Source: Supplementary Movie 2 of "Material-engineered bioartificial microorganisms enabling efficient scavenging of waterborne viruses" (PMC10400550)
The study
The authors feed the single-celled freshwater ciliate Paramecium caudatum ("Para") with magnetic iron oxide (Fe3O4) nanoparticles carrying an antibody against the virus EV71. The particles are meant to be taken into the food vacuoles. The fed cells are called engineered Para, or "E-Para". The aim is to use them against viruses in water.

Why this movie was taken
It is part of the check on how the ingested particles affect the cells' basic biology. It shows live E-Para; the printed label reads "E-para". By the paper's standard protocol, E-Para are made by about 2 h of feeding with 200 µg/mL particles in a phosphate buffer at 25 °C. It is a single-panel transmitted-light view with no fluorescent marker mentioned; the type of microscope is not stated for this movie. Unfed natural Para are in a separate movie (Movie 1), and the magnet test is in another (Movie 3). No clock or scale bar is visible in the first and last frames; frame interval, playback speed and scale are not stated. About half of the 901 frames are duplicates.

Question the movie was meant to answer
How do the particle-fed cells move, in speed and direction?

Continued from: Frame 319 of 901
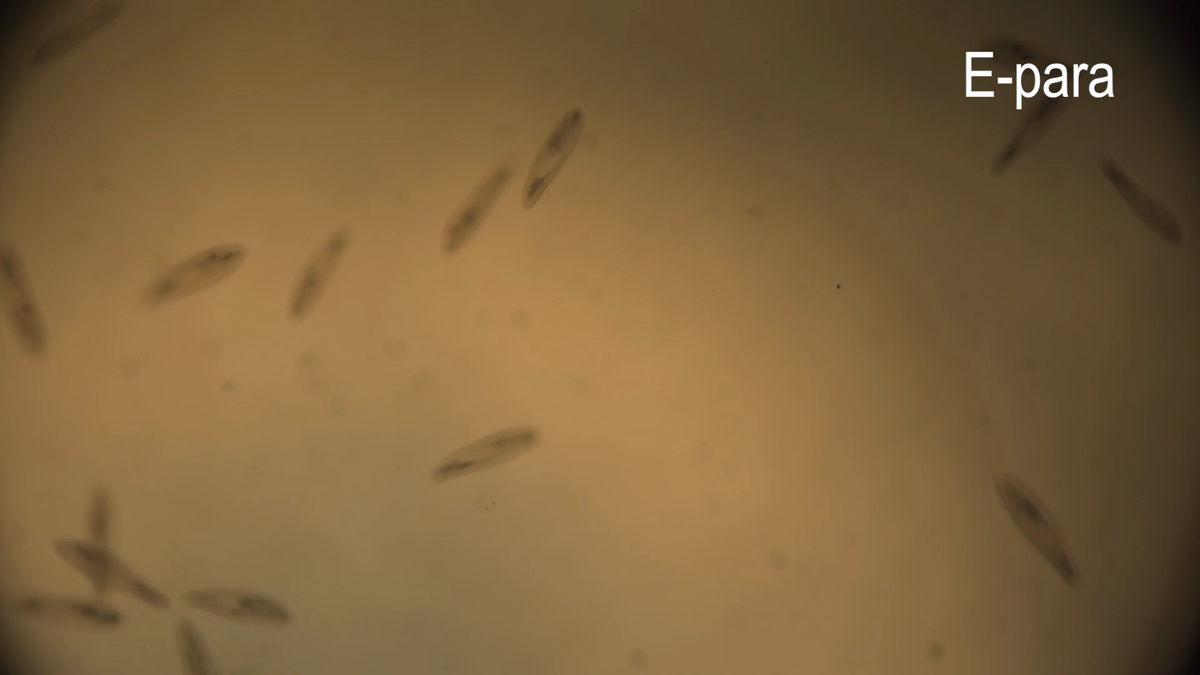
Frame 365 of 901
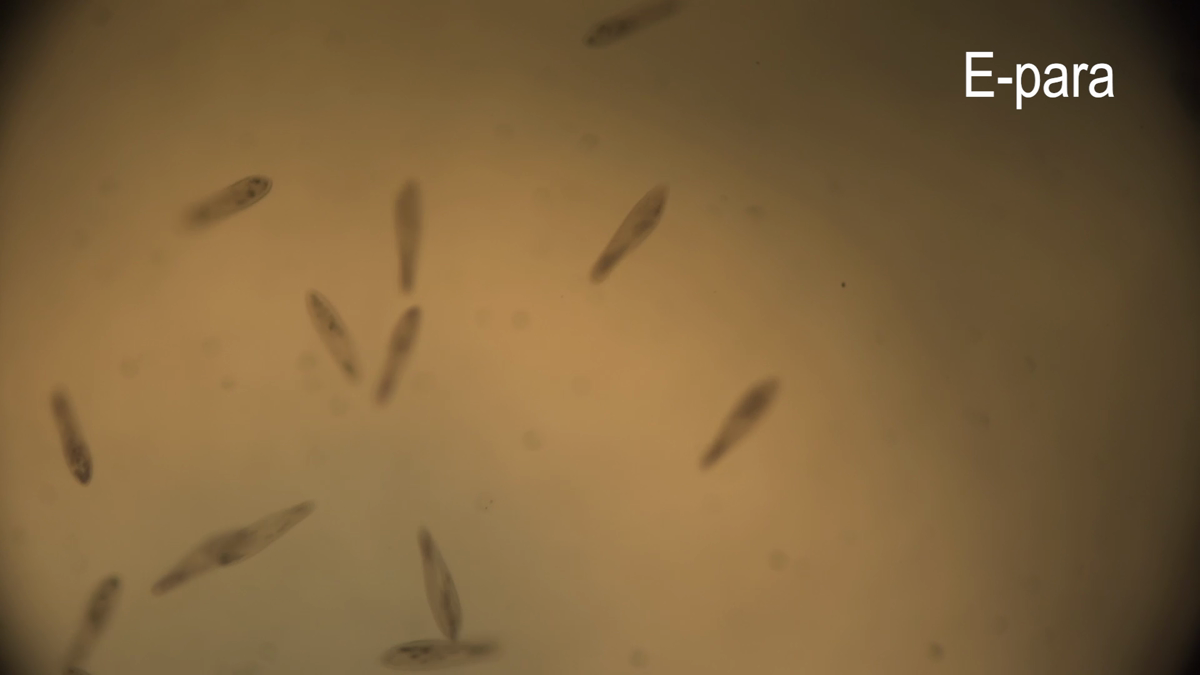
Particle-fed cells combine sustained cruising with vigorous steering, including another clear reversal. An upper-left cell swims up and left at full pace with its slender end leading, stops near frame 345, then travels back about 1.2 body lengths along its axis without turning around, dark-granule end first, before levelling and heading right. Because the run identifies the front, the return leg is backward swimming, probably driven by calcium entry and a reversed ciliary beat.

One cell left of centre pivots progressively counterclockwise by about 235°. It had been climbing toward the upper right; as the swing begins it drifts rearward by about 0.4 body length, then turns faster nearly in place. That fits a brief ciliary reversal followed by a long swivel, with no obstacle visible.

The recovered right-side cell exits on a straight course, while two others run steadily toward the lower left at about 0.8 length per 12 frames. A leftward and a rightward cell overlap, forming the long outline near the left side; their approach argues against division. A left-edge cell comes into focus with dark bodies clustered in its broader end, probably vacuoles.

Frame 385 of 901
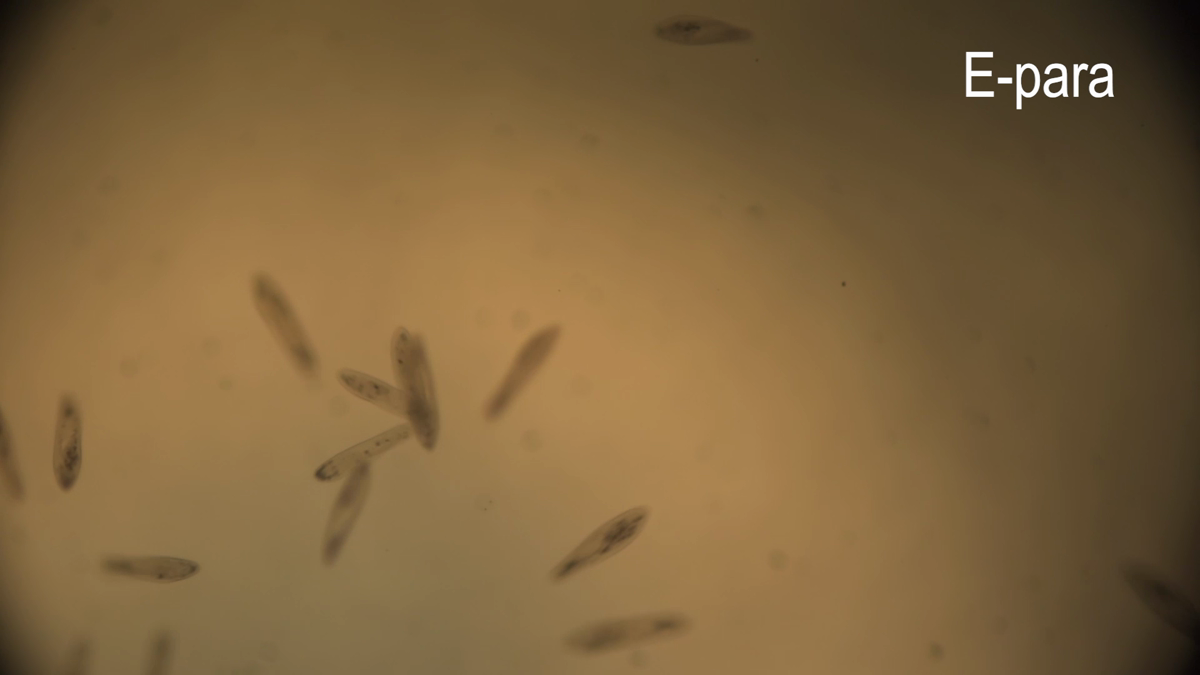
The upper-left cell that had swum backward now completes its avoidance reaction. It pivots about 95° counterclockwise, fastest at first and nearly in place, then swims off toward the lower right at full cruising pace. The granule-bearing end, which had led the backing leg, trails again, so the same front leads as in its earlier run. Ciliary reversal was therefore brief and forward beating has returned under the load.

Left of centre, cells on different courses converge into a cluster. One descends through it undeflected, while another climbs over a descending cell, so much of the overlap is probably in depth. The overlapped descending cell slows and swings about 20° counterclockwise, and a neighbour turns about 30°; contact could contribute but is unresolved. The dark overlap is not added cargo.

The long outline near the left side separates into two cells leaving in opposite directions, confirming a crossing rather than division. Cruisers elsewhere cover about 1.3–1.5 lengths in 20 frames, with no sustained slowing.

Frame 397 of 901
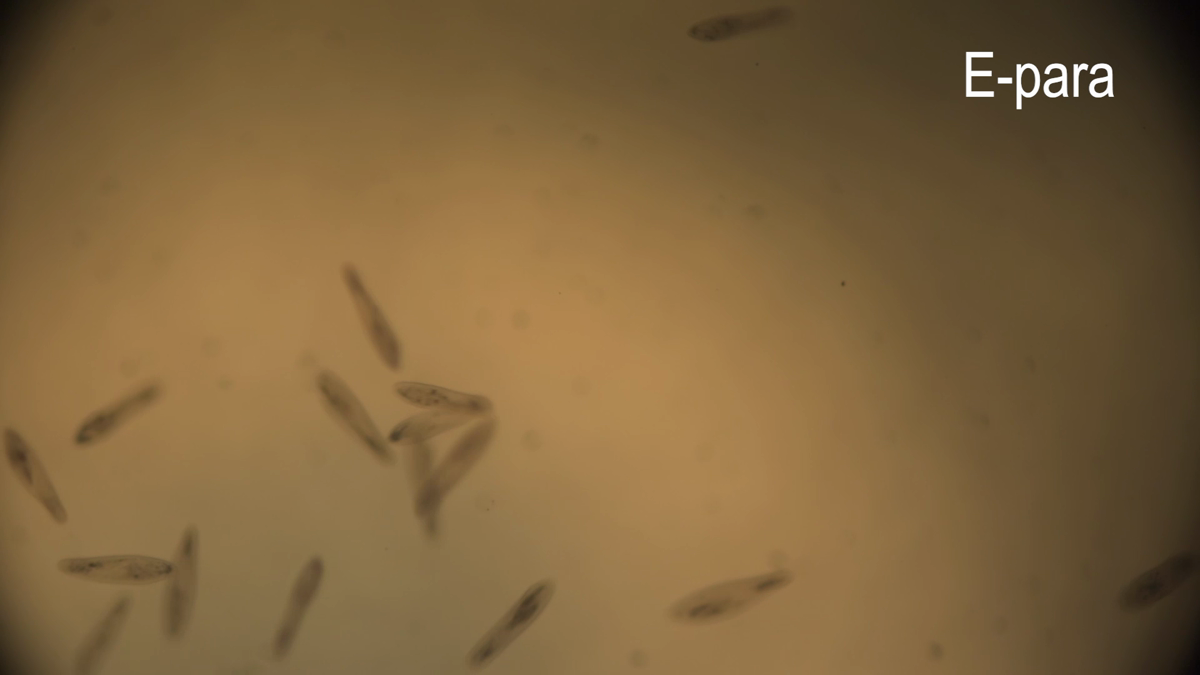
Overlapping loaded cells pass through one another's paths and recover, so the central cluster is crossing traffic rather than particle-mediated sticking. The steep overlapping pair separates: one member climbs toward the upper left, while the other regains pace and descends about 0.8 body length. Its earlier slowing was therefore temporary. A neighbour with a dark body at one end swims toward the upper right with that end trailing, speeding up as it goes. The body, probably a loaded vacuole or crystals, does not stop it.

Steering continues away from this group. A left-side cell swings about 55° clockwise while shifting half a length toward the upper right. A right-edge cell pivots roughly 60–65° counterclockwise almost in place. Uneven ciliary beating probably drives both turns; neither shows clear backing, though the right-edge cell is partly hidden.

Cruisers still cover about one length per 12 frames on opposing courses, while others advance less than half. Propulsion is sustained, but pace varies between cells and with turning.

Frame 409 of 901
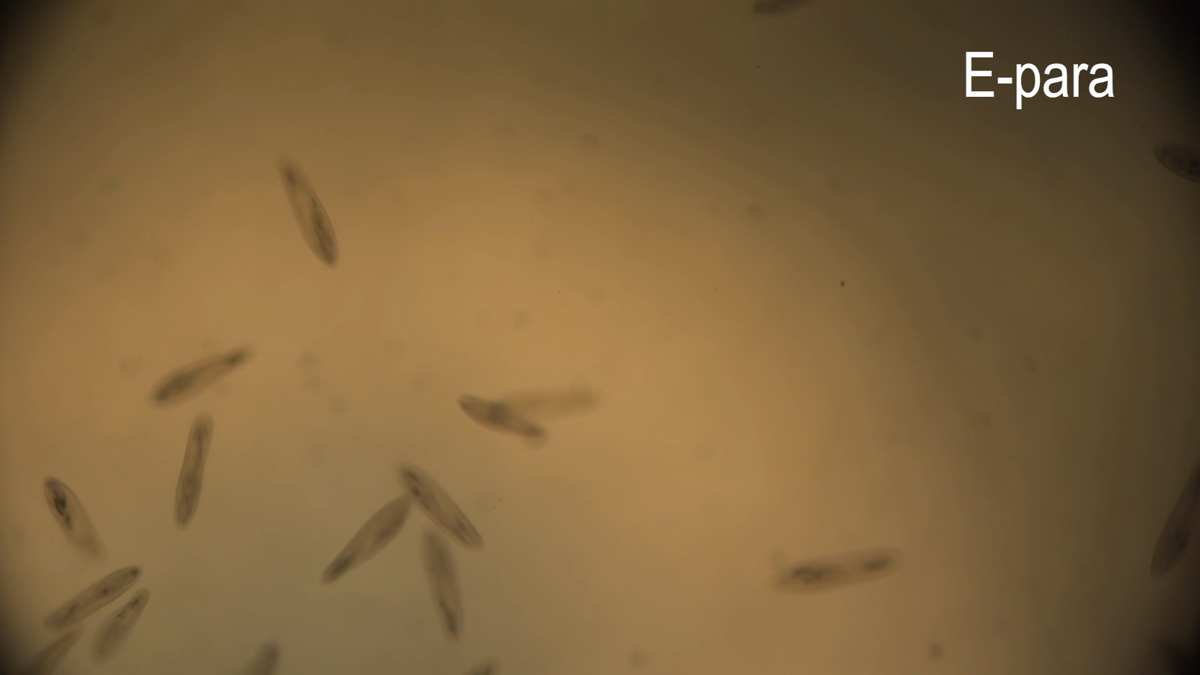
The particle-fed cells disperse from the central cluster by their own propulsion, adding to the evidence that cargo is not sticking them together. Three briefly form an X: one swims toward the lower left across two descending cells, and each covers about 0.9 to 1.1 body lengths without deflecting. The darkening where they cross clears as they part, so it was stacked cell thickness. The cell carrying the dark end body pulls ahead toward the upper right and blurs, probably leaving the focal plane, while its neighbour moves more slowly toward the lower right.

Steering continues at the edges. A left-side cell, beside a cell climbing past it, swings about 30° counterclockwise while drifting a third of a length toward the lower left. Its left end sweeps farther; contact could have prompted this, but neither touch nor ciliary reversal is established. The right-edge cell turns roughly another 30° counterclockwise, extending its earlier pivot. Most cruisers hold about one length per 12 frames, so turning remains local to individual cells.

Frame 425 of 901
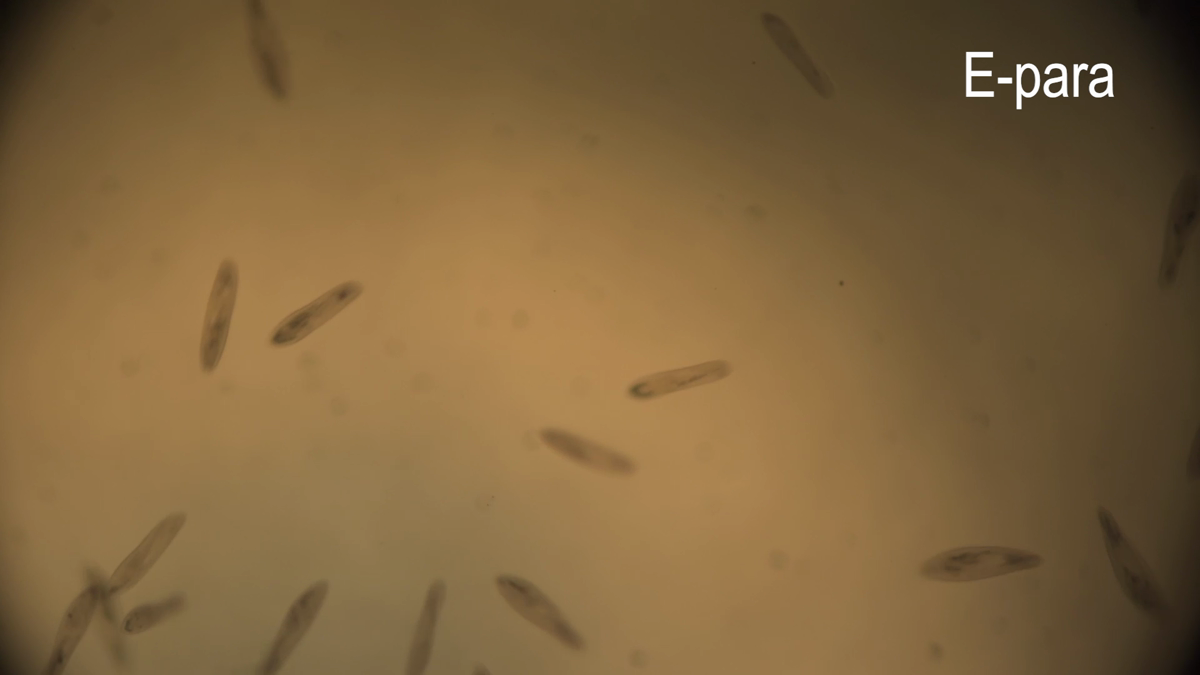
Loaded cells continue to convert ciliary beating into sustained runs. The left-side cell that had swung clockwise before frame 397 is now in full forward run, covering about 1.1 body lengths toward the upper right on a straight course. Its end with dark bodies trails, as it has since the turn, so it steered without any visible backing. A steep cell climbs past its rear, overlapping it briefly; neither deflects, so they probably lie at different depths. The cell that had swung counterclockwise lower down is a different one: it edges on toward the lower left, while a paler cell emerges from beneath it and climbs toward the upper right.

The former central cluster has dispersed. The cell with the dark end body returns to focus with that end still trailing, showing that its blur was a temporary depth change, probably from helical swimming. It covers about 1.2 lengths, against 0.8 for its neighbour.

Near the upper-right edge, a partly hidden cell pivots clockwise by roughly 70° with little travel. In the lower-left group, a cell turns clockwise and shortens, probably by tipping, while others pass it in opposite directions. Cruisers elsewhere cover about 1–1.5 lengths per 16 frames.

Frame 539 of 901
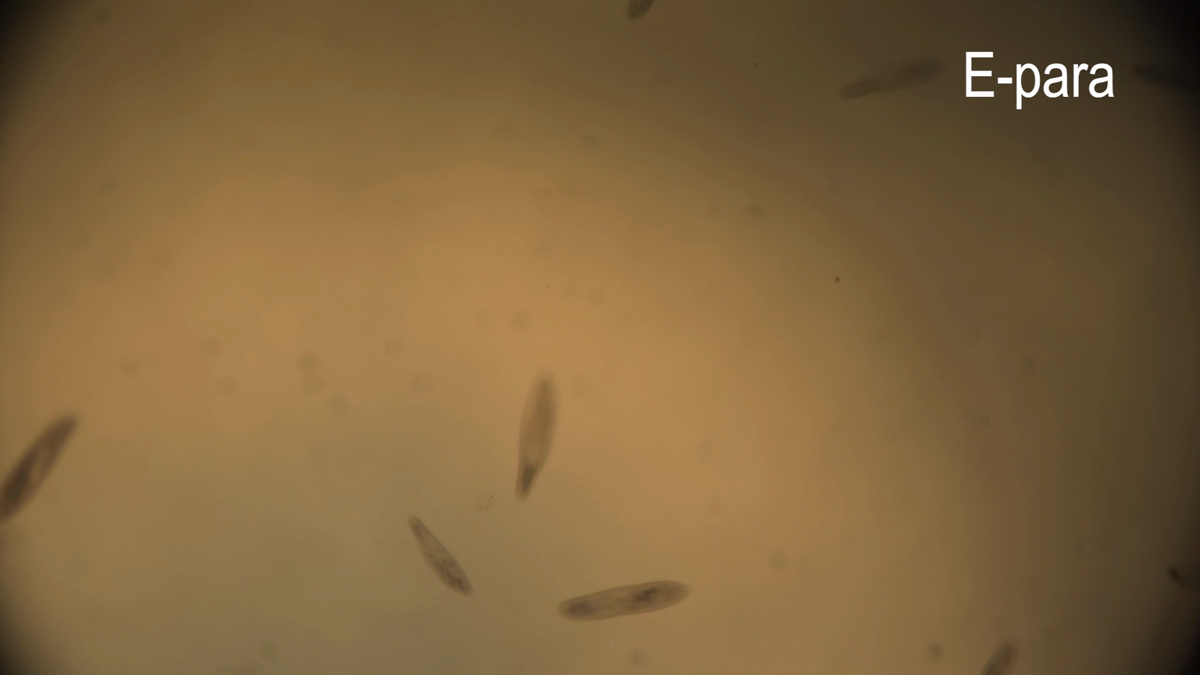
Loaded cells clear the area by swimming out at their cruising pace, without stalling or being drawn one way. Cells leave past the top, right and bottom edges on different headings, reducing the count from about fifteen to nine, while others enter from several sides. Propulsion is therefore sustained, and the emptying is again traffic.

The strongest steering is near the lower-left corner. The cell that had been edging toward the lower left moves back a short way along its axis, swings clockwise through about 250° almost in place between frames 431 and 467, then runs off to the right. The same front probably leads before and after, so this fits a short ciliary reversal and a long swivel. At the right edge another cell enters with one end leading, swings about 140° counterclockwise with little travel, and runs steadily leftward at about one length per 19 frames with its other end leading; it had probably backed into view.

The cell with the dark end body keeps about 1.1 body lengths per 19 frames, that end trailing, on a heading that bends downward and then levels, as a helix could look in projection. A descending and a climbing cell overlap and separate undeflected, probably at different depths.

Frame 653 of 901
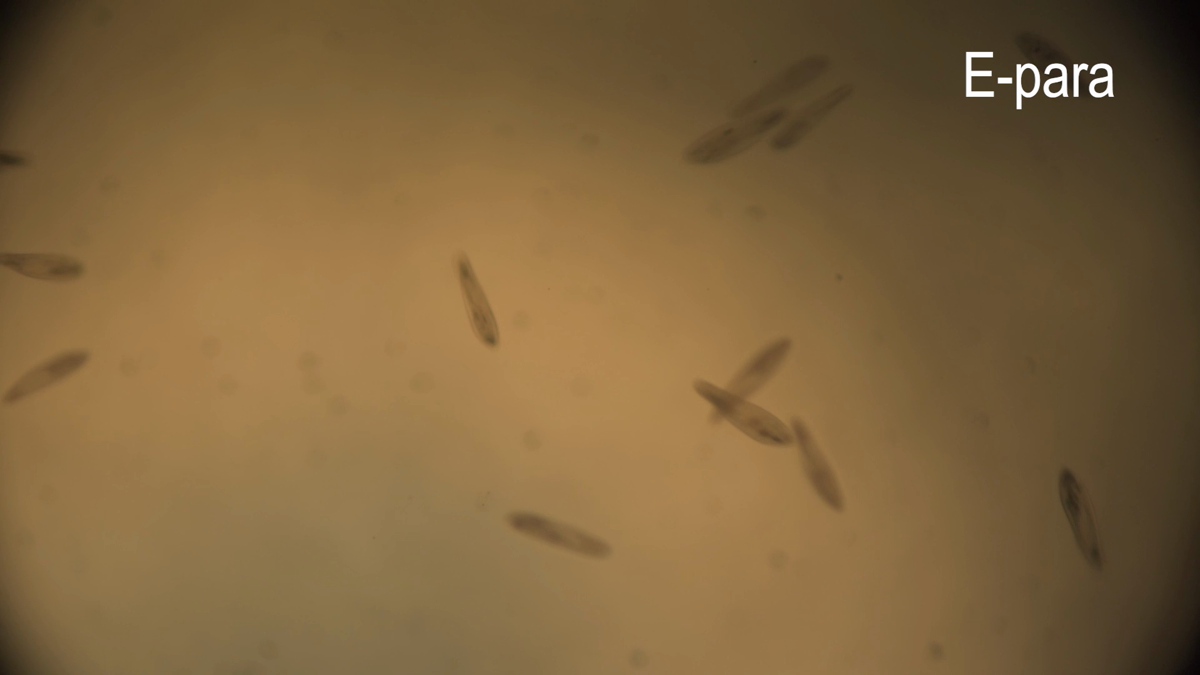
The particle-fed cells refill the area by swimming in from every side, raising the count from about nine to thirteen, so the thinning was again traffic. Propulsion stays sustained: one cell crosses from the upper right almost to the left edge at about 1.6 body lengths per 19 frames, slowing only near the end. Others descend or climb at about 1.2–2 lengths, while a slower one climbs beside them at about one.

The clearest steering comes from a left-side cell climbing toward the upper left. It almost stops, shortens as it tips, swings roughly 60° counterclockwise, then probably leaves leftward, although a neighbour makes its identity uncertain. Uneven ciliary beating could drive this turn; no backing is visible. In focus, its trailing half shows many small dark granules, possibly particle-filled vacuoles or crystals.

An opposed pair near the upper left overlaps and separates undeflected, again arguing against sticking. The new overlaps right of centre and near the top form as cells on different courses converge.

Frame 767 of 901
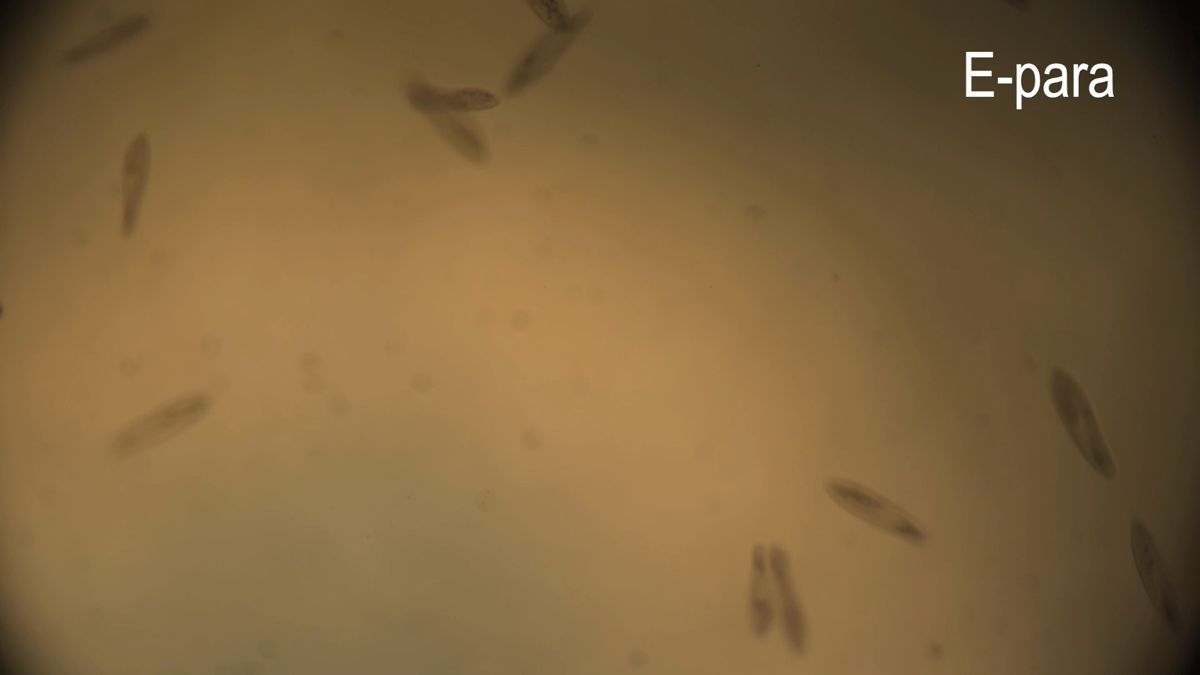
The particle-fed cells combine long, steady runs with another complete avoidance reaction. A cell climbs toward the upper left at about 1.4 body lengths per 19 frames, then shifts back about half a length without turning around. Its upper end next swings clockwise by about 100°, and it moves off toward the upper right. Calcium-driven ciliary reversal followed by renewed forward beating probably explains this. The climb identifies its front, and a dark body, probably a vacuole, sits toward the rear.

A cell heading toward the lower left comes into focus, stays in place for about 19 frames, then resumes its heading and blurs; swimming in depth may explain the pause. Another crosses from the left edge toward the lower right at a steady 1.3 to 1.5 lengths per 19 frames once fully in view, so propulsion is not fading.

The centre empties as cells swim outward, yet about twelve remain. Two lie side by side near the bottom, but this momentary alignment does not establish adhesion or conjugation.

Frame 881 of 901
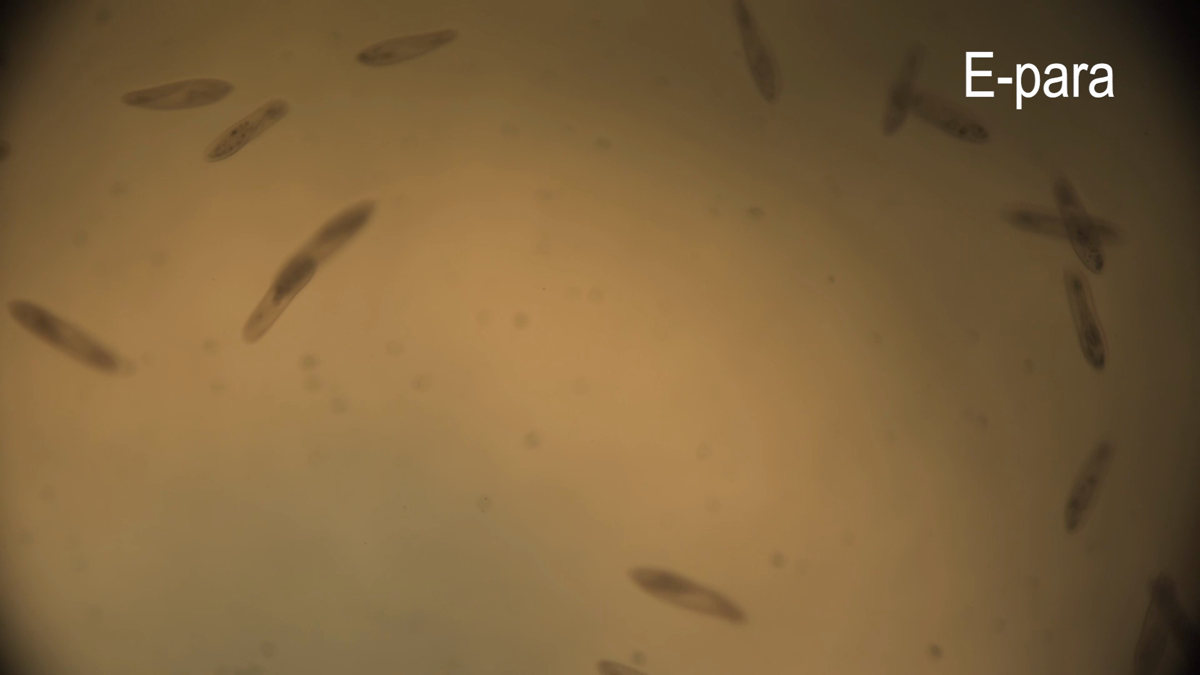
A granule-rich particle-fed cell completes another avoidance reaction, this time close to a possible obstacle. It runs toward the lower left at about 1.1 body lengths per 19 frames until, near frame 833, its tip reaches a cell lingering at the left edge. It then moves back about 0.7 length, shortens as it tips, swings counterclockwise through about 190°, and swims off to the right with its original front leading, at about half its former pace. Contact at the front is a known trigger for calcium-driven ciliary reversal, but touch is not resolved. In other work, fewer than one in twenty encounters between swimming Paramecium drew a reaction (PMC10206458).

Two cells entering at the left cross toward the lower right on almost straight, similar courses. One covers about 1.5 lengths per 19 frames and the later one about 1.8, so pace differs between cells rather than fading over time. The side-by-side pair near the bottom swims upward, briefly overlaps, then separates, which argues against conjugation or particle-mediated sticking.

New arrivals raise the count to about sixteen. The long outline near the left is probably two overlapping cells; their dark overlap is stacked thickness rather than extra cargo. Mixed headings still show no common pull.

